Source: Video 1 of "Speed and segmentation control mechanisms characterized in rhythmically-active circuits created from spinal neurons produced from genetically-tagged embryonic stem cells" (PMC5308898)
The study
The authors turn mouse embryonic stem cells into spinal neuron types with retinoic acid and a smoothened agonist (SAG), grow them as spheres or plated networks of mixed or defined composition, and record their activity.

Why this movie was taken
It is part of the basic description of matured mixed spheres. The line is En1:Cre;R26/C:LSL:Tomato (a V1 interneuron reporter), differentiated with 1000 nM SAG and imaged 16 days after the stem-cell stage. About 15 spheres of roughly 50,000 cells each, containing several neuron types and glia, are in one field. Colour shows calcium intensity change (dF/F), not tomato; the caption gives the scale as black to white, while the frames look blue (low) to red (high). The indicator is probably the dye Oregon Green BAPTA-1. No activity-evoking drug is mentioned. Single panel, 4x objective; scale bar 500 µm (printed "µM"). Plays at 2x speed; no clock is printed.

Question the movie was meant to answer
Does calcium in the spheres change over time without added drugs, and how are any changes distributed within each sphere and between spheres?

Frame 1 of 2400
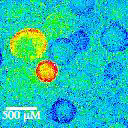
Each sphere is a self-assembled spinal network of roughly 50,000 cells. Excitatory and inhibitory neurons grow among glia, with V1 inhibitory interneurons expected among them, since the line carries a V1 reporter. In such networks, recurrent excitation can recruit neurons into a shared burst. Spikes then open voltage-gated calcium channels, and pumps and exchangers clear the calcium over a slower time course. The dF/F signal therefore reports pooled population activity, with a possible glial share, and single cells are not resolved. With no drug mentioned, the movie tests whether these circuits drive themselves, and whether separate spheres keep independent time.

At this moment the spheres are in different states. Two neighbours have raised calcium: the smaller is high throughout, and the larger is high mainly around its rim, with a weaker interior. Several others lie below baseline, most strongly at their edges, probably between bursts, and the rest barely stand out from the background. Such close neighbours differing argues against one signal driving all the spheres at once. The two active ones could be coupled or coincide by chance. Stronger change at the rims could mean more responsive outer cells, or simply better dye loading and less blur there. One frame cannot show whether calcium is rising or falling.

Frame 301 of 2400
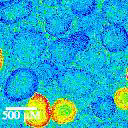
The spheres are driving themselves through bursts, each largely on its own schedule. The first two active spheres recover, the larger by about frame 50 and the smaller by about 70, while the right-hand sphere below the top-right corner fires and fades. A central sphere then ignites near frame 125 while its touching neighbour stays low, and a small right-hand sphere follows near 177. Near the bottom, the round sphere that had been among the lowest goes off the scale within about 8 frames near 189, supporting the view that low spheres were between bursts. Its contacting neighbour has been active since about 281, and spheres at both sides are up too; coupling or chance could explain the adjacent pair.

Each burst rises within a few frames across most of the sphere, as expected if recurrent excitation recruits the population. The longer ones are not single discharges: the round sphere stays high for about 100 frames, dipping and refiring three times before its calcium now falls, and the central one refires near 185. So burst length probably reflects repeated firing, with pumps clearing calcium in a few tens of frames once it stops. What stops each burst is not shown; synaptic depression or a slow potassium current are candidates. The lower-left sphere's rim sinks gradually, probably the slow tail of an earlier, unseen burst.

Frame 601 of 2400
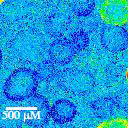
The spheres keep bursting in turn, so most carry their own rhythm generator. A sphere at the top edge, the central one, the right-hand one and the large one below the centre turn on one after another between about frames 317 and 345, and all four have recovered before the upper-left sphere fires near 417. Its large neighbour follows near 501 as it fades, then the top-right sphere fires near 545, now decaying while its contacting neighbour stays low. The staggered four-sphere overlap could be chance or weak coupling, but contact clearly does not enforce synchrony.

Recovery also differs: of the touching pair near the bottom, the round sphere that fired first returned to baseline by about frame 335, then sank below it at the rim, while its later-firing neighbour stayed raised until about 425. That neighbour flickers up repeatedly, last near 413, and then clears within about 20 frames, so longer firing explains its slow fade better than slow clearance. The sinking rim supports a between-burst state, though baseline may be an average that includes bursts.

The large left sphere's burst was strongest along one side of its rim, so recruitment is not uniform within it; regional recruitment or uneven dye are possible. The lower-left sphere shows no burst, so intervals probably vary widely.

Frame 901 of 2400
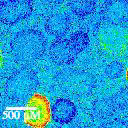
The lower-left sphere, silent until now, fires the strongest burst of this interval, so it has a working network with a long interval. Its sunken rim goes off the top of the scale within 4 frames near 669 and stays high for more than 100 frames, with deep dips near 717 and 757 that are each regained. Only after about 785 does calcium fall, nearing baseline in about 40-50 frames. That pattern fits sustained, repeatedly rekindled firing, then clearance. Long rest may have let synapses recover from depression and so recruit more cells, though that is a guess. The right-hand sphere below the top-right one fires two strong, short bursts, near 617 and 857, and is fading from the second now.

Contact gives mixed evidence for coupling. Just before the lower-left burst, three spheres in contact fire in order from the top edge to the centre, near 629, 637 and 653. As the lower-left one rekindles near 761, its neighbour in the corner, the small sphere beside it and the larger sphere beyond follow within about 12 frames. Yet the central sphere and the larger one below it, which earlier overlapped, now burst 120 frames apart. The lower-right sphere, meanwhile, is active alone for about 100 frames. The sphere beneath the lower-left one is now firing, most strongly along the rim facing its round touching neighbour, which stays low.

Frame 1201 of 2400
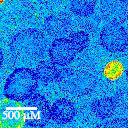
The spheres go on taking turns, and one touching pair near the bottom now fires in sequence. The large left sphere bursts near 925, again strongest along part of its rim, and recovers within about 50 frames. As the first sphere of the bottom pair finishes, its round neighbour surges off the scale near 981. It stays high for about 65 frames, dips and refires near 1037, then clears within about 30. Delayed excitation or release from inhibition could link them, but independent rhythms would also fit; this pair fired in the opposite order at their first burst.

A sphere at the top edge fires near 989, sinks most of the way to rest and refires near 1077, so its network resets quickly. Its upper-left neighbour joins about 8 frames after that second burst. Small bottom, small right and lower-left corner spheres then take brief turns; now the small right one is strongly active and the corner one moderately.

The lower-left sphere's rim keeps sinking after its burst, but more than half of that fall is shared by the gaps between spheres, so it says little about slow clearance. A deep low does not mean firing is imminent: the central pair stays low throughout. The round sphere's rim swung furthest both ways, probably favouring stronger optical signal there over simply more excitable cells.

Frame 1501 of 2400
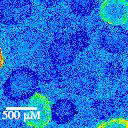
Most spheres keep firing alone or in loose overlap, so self-driven activity continues with no field-wide rhythm. The lower-right sphere surges off the scale near 1249, and short bursts of the right-hand and top-edge spheres come and go while it is up. The large sphere below the centre peaks near 1305, still within that burst. A sphere in the upper field fires next, then one at the right edge and the large left one. Finally the sphere beneath the lower-left one turns on near 1413, the bottom edge near 1441 and the top-right corner near 1449. These three are now declining as a left-edge sphere fires. Two of them are far apart, so their overlap probably reflects chance rather than contact.

The sphere beneath the lower-left one has fired again, but both its touching neighbours are still low, including the round one that followed it last time. A delayed response remains possible, but the earlier sequence now looks less like reliable relay.

The large left sphere again bursts mostly along one arc and is faint within about 50 frames. This favours a lasting local difference in excitability, connections or dye. The lower-right sphere holds a plateau for about 75 frames, then loses its calcium within about 20. Its longer burst therefore reflects longer firing, not slower clearance. The central pair stays low.

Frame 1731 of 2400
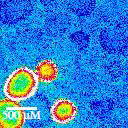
The sphere networks keep bursting on separate schedules, and two long-rested ones now fire very strongly. After spheres at the top edge, right side, left and centre-right have had their turns, the lower-left sphere goes from its deep low to off the scale within about 8 frames near 1650. It holds there for about 45 frames, then dips in steps to about 1717 and is back at saturation by 1731. Such rekindling means renewed firing rather than slow clearance alone. The round bottom sphere follows near 1681, without an evident burst in its neighbour beneath the lower-left sphere, so that neighbour is not a necessary trigger.

This is consistent with rest restoring excitability, perhaps through synaptic recovery, although these rims also give the largest optical swings. As the lower-left sphere rekindles, the small sphere and the corner one touching it ignite together near 1725, as they did near 765 in its previous burst. Repetition makes coupling within this trio more plausible, but the sphere beneath stays low, so any coupling is selective, and coincidence is possible.

The larger member of the central pair also ends its silence near 1657, then returns near baseline within about 45 frames while its touching partner stays low, again showing that contact does not enforce synchrony.

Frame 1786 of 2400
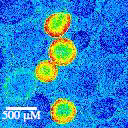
A group of touching spheres is now active together: the small sphere beside the lower-left one stays high from its start near 1725, its upper neighbour ignites about 32 frames later, and the next sphere up follows that one by only about 4 frames. The last step is fast enough for excitation passing between contacting spheres, perhaps through axons. The first, long delay is weaker evidence, and the whole field shifts slightly in the frame where the middle sphere starts, so a mechanical nudge or coincident rhythms remain possible. Any such coupling is selective, because a low sphere just beside the middle one of the chain and the one beneath the lower-left sphere both stay low.

The bottom round sphere falls and surges again at least twice, near 1757 and 1777, reaching the top of the scale each time, so its long activity consists of repeated network discharges. The small sphere fluctuates more mildly.

The lower-left sphere, by contrast, holds for about 20 frames, drops steeply and is nearly at baseline within about 35 more, probably because firing stopped and pumps then cleared its calcium.

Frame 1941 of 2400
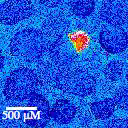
The sphere networks wind down into a brief lull, with no sphere clearly bursting at about frame 1889, before one that had stayed low beside the chain fires off the scale. The chain recovers in the reverse of its firing order: the upper sphere first, then the middle, and the small sphere last. If excitation did pass along it, each network still ended its own burst, perhaps through local synaptic depression or potassium currents.

The small sphere stays high past frame 1838, then falls almost to baseline within about 25 frames, as quickly as the bottom round one. This further favours sustained firing over slow clearance as the reason for long bursts.

The newly active sphere rises only after its chain neighbours have recovered, and is still strongly active, fading slightly. They stay quiet, either because they are uncoupled or because they are refractory after their own bursts. Its wedge shape probably reflects packing against them. A left-edge sphere also fires briefly, on its own.

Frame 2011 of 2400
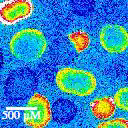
The sphere networks swing from the lull into the widest overlap yet, with nine active at once. The lower-right sphere, the right-hand one below the top-right corner and the large left one, far apart, turn on in that order within about 8-12 frames. The top-left one follows near 1993 and the one beneath the lower-left sphere near 2000, then two at the edges and the large sphere below the centre by about 2009. Such a cluster qualifies the independent-timing view: a shared influence, perhaps long axons or a change in the medium, is possible. The staggered starts and silent spheres argue against one pulse driving all, and chance remains possible after a lull that left many networks rested.

The wedge-shaped sphere dips and recovers twice while staying high, consistent with repeated discharges. The lower-left and bottom round spheres, whose last strong bursts ended about 200-250 frames ago, stay low and may still be refractory. The round one remains low even though its neighbour's burst is strongest along the rim facing it, again arguing against reliable relay.

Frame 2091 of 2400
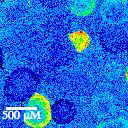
The cluster grows slightly and then breaks up sphere by sphere, so whatever aligned the starts did not impose a common end. The top-right corner and small right spheres fire by frame 2024, bringing about ten networks up together, and the top-edge one follows by frame 2038 from a low state. The large left sphere is nearly at baseline by then, and the one below the centre by about frame 2064. Such staggered entry and exit favours loosely overlapping rhythms over one shared pulse, although weak coupling could still bias the starts.

Several networks rekindle before calcium clears: the lower-right sphere surges again near frame 2051 and recovers by 2078, the top-edge one refires after a partial fall, and the wedge-shaped one keeps cycling, now active for nearly 200 frames. Recurrent excitation probably restarts before synaptic depression or potassium currents fully silence them.

The sphere beneath the lower-left one declines slowly, while the lower-left and round ones beside it remain low.

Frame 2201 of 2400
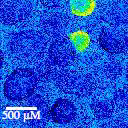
The cluster has dissolved, leaving only two spheres clearly active by the end, which favours transient overlap over a lasting shared rhythm. The wedge-shaped network has now been active for about 300 frames and has settled into a regular cycle. It sinks to troughs near frames 2117, 2149 and 2181, surges within about 8 frames after each, and is now falling again, without returning to its old low. That period of about 32 frames fits recurrent excitation reigniting before its calcium is cleared. The surrounding spheres stay low, so its sustained drive has not recruited them in this interval.

The sphere beneath the lower-left one fades by about 2113, and its neighbour in the lower-left corner is up by frame 2128 and back near baseline by about 2164. This could be a relay or a release from inhibition, but one sequence cannot exclude chance. The top-edge sphere, at rest by 2109, is at the top of the scale by about 2141-2149, so it resets quickly again. It then falls over more than 40 frames but partly rekindles near 2193, so its burst too is prolonged by renewed firing.

The lower-left and round spheres remain in a deep low, which suggests long recovery or insufficient drive to ignite.

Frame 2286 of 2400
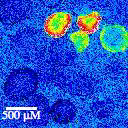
A sphere that had been silent all along now ignites together with its neighbours. The one touching the wedge-shaped sphere from above turns on near frame 2249, while the wedge lies at a trough. The wedge surges by 2253 and the large right-hand sphere leaves a deep low by 2257. About 28 frames after the first, another sphere in the upper field fires across a small gap, near 2277.

The order suggests that excitation could pass from the newly active sphere to the wedge and outward, perhaps through axons, rather than from the wedge to its surroundings. However, the wedge was already cycling, with surges near 2185, 2213 and 2225, and could have reignited on its own, and the low sphere on its other side stays silent. Coincidence therefore remains possible.

Shared onset again brings no shared ending: the right-hand sphere is weak by 2286 while the one above the wedge stays strong, probably because each network's own depression or potassium currents set its duration. A left-edge sphere fires earlier and fades separately; the lower-left and round spheres remain low.

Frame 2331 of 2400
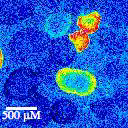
The wedge-shaped network keeps discharging in short cycles: it sinks by frame 2293, surges by 2309, falls again by 2323 and is high once more by 2331. Recurrent excitation probably reignites it about every 20-30 frames, after depression or potassium currents only briefly quiet it. Much of each calcium peak is lost within about 7 frames, so the 45-frame fade of the nearby upper-field sphere probably includes waning firing as well as clearance.

The sphere touching the wedge from above stays high through the first cycle, weakens by 2323, then rises with it in the second. That supports intermittent coupling, with coincidence still possible.

The large sphere below the centre jumps from rest within the same 8 frames, strongest at its rim, so its network recruits rapidly. A left-edge sphere fires too. A shared influence is possible, but the low sphere between the wedge and the large one stays silent, arguing against simple contact relay. The lower-left and round spheres remain low.

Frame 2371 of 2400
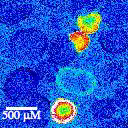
The bottom round network ends more than 500 frames of quiet with an explosive burst. Its deep low eases only slightly by frame 2358, it is strongly active by 2364, and nearly its whole rim is off the scale by 2371. Such rapid recruitment fits recurrent excitation in a rested circuit, perhaps with recovered synapses, though the low itself again did not predict when it would fire. The sphere beneath the lower-left one is quiet, so it was not needed as a trigger. The fading large sphere nearby could have contributed, as could chance.

The wedge-shaped network nearly falls silent by 2351, then is high again by 2364, stretching its cycle slightly beyond my 20-30 frame estimate. Its touching upper neighbour stays active through that trough and strengthens only slightly with the rebound, so coupling, if present, is weak.

The large sphere peaks near 2338 and fades smoothly over about 30 frames, without rekindling. The lower-left network remains in its low.

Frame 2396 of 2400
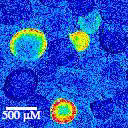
The wedge-shaped network nearly falls silent and then reignites alone. Its calcium drops steeply by frame 2375, is close to baseline by 2392, and is high across the whole sphere 4 frames later, so recurrent excitation probably recruits its population almost at once when inhibition or depression lifts. The sphere touching it from above fades steadily and shows no rebound at 2396, which weakens the case for coupling, although a delayed response could fall after this frame.

The large left network jumps from rest within 4 frames and then holds for about 20, again strongest along its upper arc. That plateau suggests continued firing rather than a single discharge, and the repeated arc fits a lasting local difference in excitability, connections or dye.

The bottom round network dips, regains its peak by 2383-2388 and begins to decline, consistent with renewed firing. The lower-left network stays low beside the active left one. To the end, spheres drive themselves without a shared rhythm.

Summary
Each sphere is a small spinal network whose neurons probably excite one another until most fire together. Calcium enters with the spikes, and pumps clear it once firing stops, perhaps through synaptic depression or potassium currents. In cultured embryonic rodent spinal cord slices, blocking AMPA-type synaptic excitation abolishes such network bursts (PMC7198714). Spheres took turns bursting throughout, most rising within 4-8 frames. Long bursts were held up by repeated refiring and then cleared within tens of frames. Two neighbours were active at frame 1, and a small right-hand sphere and a corner one at 1201. The lower-left sphere fired very strongly for about 110 frames from 669 and again from 1649, with long quiet periods between. Three touching spheres were up together by 1786, and no sphere was active from about 1861 to 1905. A wedge-shaped sphere, silent until then, fired near 1909 and cycled to the end. About ten spheres overlapped near 2030, but only two remained clearly active at 2201. The bottom round sphere burst again near 2361, and the large left one near 2377. The signal drifted down across the whole field, probably partly from dye loss, so slowly sinking rims are only weak evidence of slow clearance.

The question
Yes: calcium rises and falls repeatedly in the spheres without any drug mentioned. This is clear from comparing frames 1, 1201, 1941, 2201 and 2396, where different spheres are active each time. Within a sphere, change usually involves most of the visible population and is strongest at the rim, though projection and dye loading could exaggerate this. Between spheres, timing is mostly separate, and each has its own pace. The sphere beneath the lower-left one fires every 552-588 frames, the round one every 680-796 and the right-hand one every 240-400, while the central one is irregular. Touching neighbours often differ, as at 1941 and 2396. Still, nearby spheres start within about 12 frames of each other more often than when each sphere's record is shifted independently (21 pairs against about 11). Wider and narrower windows give weaker evidence, so weak coupling is possible but not shown. The movie answers clearly for change over time and partly for distribution. It does not resolve cells, separate neurons from glia, prove coupling or identify what drives the bursts.

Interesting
First, the wedge-shaped sphere stayed low for about 1900 frames, then held near the top of the scale for about 50 frames and settled into refiring, about every 30 frames late in the movie. Its circuit may have two activity modes. I am confident of the cycling, less so of a mode switch, since it happened once. Longer recordings, with glutamate receptors or inhibition blocked, or V1 neurons silenced, would test this.

Second, some neighbours fired together repeatedly. The small and corner spheres touching the lower-left one ignited together as it rekindled, near 765-773 and again near 1725. Near 2249 the sphere above the wedge fired about 4 frames before it. Yet contact often failed to recruit. Axons may couple spheres selectively, but confidence is low. Longer recordings, stimulation of one sphere, and cutting connections would distinguish coupling from chance.

Third, the large left sphere repeatedly responded most along one arc, seen at frames 1 and 2396. That region may be more excitable, better connected or richer in one cell type. The recurrence is clear, but its cause is uncertain because dye or tilt could contribute. Imaging a genetically encoded indicator in sections through the sphere, then staining for cell types, would test it.

